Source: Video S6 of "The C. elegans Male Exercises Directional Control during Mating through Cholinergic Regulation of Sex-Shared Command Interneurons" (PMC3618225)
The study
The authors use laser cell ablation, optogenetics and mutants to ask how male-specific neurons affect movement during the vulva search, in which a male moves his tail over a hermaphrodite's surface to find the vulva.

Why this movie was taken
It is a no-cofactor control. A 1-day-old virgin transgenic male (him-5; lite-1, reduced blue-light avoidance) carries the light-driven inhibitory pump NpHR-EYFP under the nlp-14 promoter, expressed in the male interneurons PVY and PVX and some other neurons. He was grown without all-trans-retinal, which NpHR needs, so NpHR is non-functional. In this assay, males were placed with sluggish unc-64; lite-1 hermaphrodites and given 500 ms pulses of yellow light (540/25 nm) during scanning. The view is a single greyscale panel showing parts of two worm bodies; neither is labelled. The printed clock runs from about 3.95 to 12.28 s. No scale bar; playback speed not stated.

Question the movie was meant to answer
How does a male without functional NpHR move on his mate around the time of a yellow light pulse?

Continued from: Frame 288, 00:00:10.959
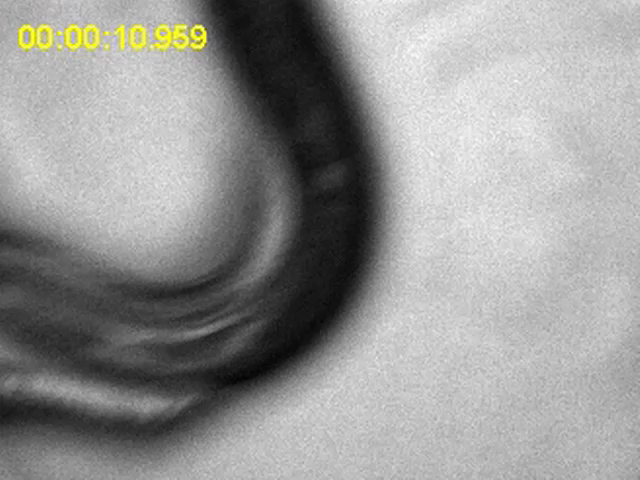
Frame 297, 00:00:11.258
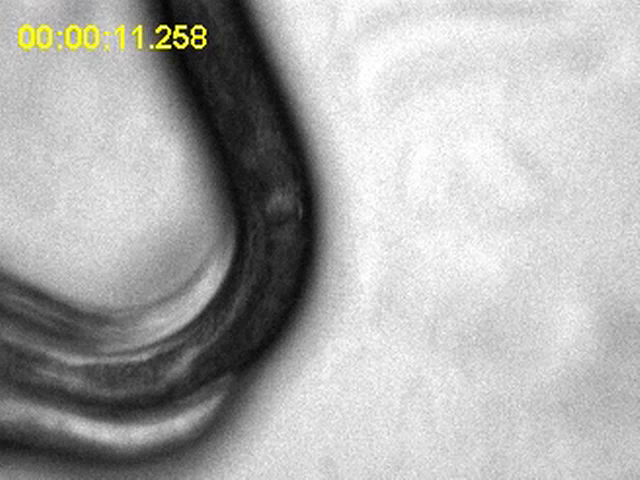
The male's tail breaks out of its lag and slides again along his mate's second side, while his probable head end keeps withdrawing tailward along her first. Sharper focus by 11.078 s makes the first steps hard to measure. After that her pale patch is nearly stationary in view, so the tail tip's continued forward creep is real movement past her. Over the whole interval the tip gains roughly one male body width, and the pale anterior taper retreats around the inside of her bend by a similar or slightly smaller amount.

This third stick-and-slip episode supports one male backing around her end. AVA-linked thrust probably fed body into the unseen loop until the tail overcame friction, while ventral tone kept it against her cuticle. She supplies little of the movement.

The tail resumes before any clear light change, so light did not trigger the slip. The field looks slightly brighter at 11.258 s, possibly the start of a third pulse. If so, this is its baseline: active backing, as expected with PVY and PVX unsilenced.

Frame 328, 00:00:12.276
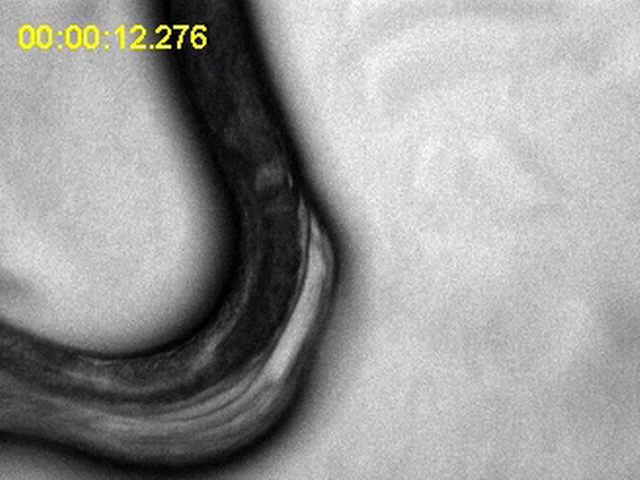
The male keeps backing through a third yellow pulse and after it, with no halt or reversal. The field is bright from about 11.29 to 11.66 s, a pulse of only about 0.35-0.4 s. His tail tip advances throughout and gains about three male body widths past the pale patch in his mate. It is faster in the light, at four to five widths per second, and falls to about two per second after light-off. His probable head withdraws along her first side and leaves view, supporting one folded, tail-first animal. She creeps slightly the same way as his tail after the pulse.

Better focus shows a pale segment travelling with his tapered tip, so it is his tail tissue, though spicules and rays remain unidentified. A growing hump behind the tip, still against her cuticle, suggests ventral flexion or body thrust.

The tip ends near a small bright mark at her surface beside that patch. It could be her vulva, and his slower pace could be an approach to it, but no stop or spicule insertion is visible. Across three pulses, light alone never reversed him or stopped him at once, as expected if NpHR without retinal left PVY, PVX and the drive to AVA working, though no neural activity was measured.

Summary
A scanning male holds his ventral tail to his mate, where sensory rays report contact. Ventral muscle tone keeps the grip, and the command interneuron AVA drives backing; the connectome places PVY and PVX between contact sensation and this drive. None of this activity is visible here.

One male, folded around a sluggish hermaphrodite, appears to back throughout. She is not motionless: she creeps lengthwise by about her own width before 7.0 s and withdraws by about two-thirds of it during his turn. From 3.95 s his probable head withdraws along one flank while his probable tail advances along the other. In a first pulse (about 5.15-5.85 s) his tail slows from about 5.4 s but never stops; it stays slow until about 6.6 s while his body bows outward, then slides quickly around her bend. In a second pulse (about 7.95-8.9 s) he slides on at about five body widths per second, then slows sharply at about 8.4 s near her tapered end. Between about 9.0 and 9.46 s he curls around it, and he scans her other side, with a brief lag near 10.8-11.0 s. Through a third pulse (about 11.29-11.66 s) his tail moves fast, then slows. At 12.28 s it is still on her flank.

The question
Without functional NpHR, the male kept his tail on his mate and kept moving tail-first around all three pulses, with no visible reversal or lift-off. Frames at 5.09-5.93, 7.96-8.92 and 11.26-12.28 s show this, and the turn by 10.00 s shows intact scanning behaviour. In the study's retinal-fed movie (Video S5), a male instead stops within about 0.15 s of light, stays stopped for its 0.7 s, and moves again about 0.15 s after. The movie answers clearly for this male: light with the inactive transgene did not reverse, detach or promptly stop him. It answers only partly for subtler effects, because he slowed about 0.2 s into the first pulse and 0.4 s into the second. The first slowing outlasted the light, the second fits arrival at her end, and the third pulse brought no slowing. Pulses are inferred from brightness and vary from about 0.35 to 0.95 s, not the stated 500 ms; tail identity comes from the turn. It shows one animal and no neural activity, so it cannot itself show what PVY and PVX do.

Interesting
1. His tail advanced in stick-and-slip episodes (about 5.4-7.0, 9.5-10.7 and 10.7-11.3 s), with body bowing or looping visible in the first two. Thrust may store bend until friction yields, or drive to the posterior may be intermittent; the first began in light, the others did not. Confidence in the pattern is moderate, in the cause low. Tracking tail and midbody speeds while imaging muscle calcium, or altering cuticle friction, could separate these.

2. Sliding slowed near her tapered end (from about 8.4 s) before the tight turn, which began within about 0.15 s of light-off. Males in other recordings slow at a mate's end before turning (PMC10837012), so the pause may let ray input recruit ventral flexion, or merely reflect geometry; a weak light effect remains possible. Confidence is low to moderate. Compare turns with and without light, and after ray neuron ablation.

3. His tip slowed to less than half its lit pace after the third pulse and ended near a small bright mark at her surface (12.28 s), possibly the vulva, without visible stopping. He may be arriving, or it may be unrelated tissue. Confidence is low. Longer, sharper recordings and vulvaless mates would test this.

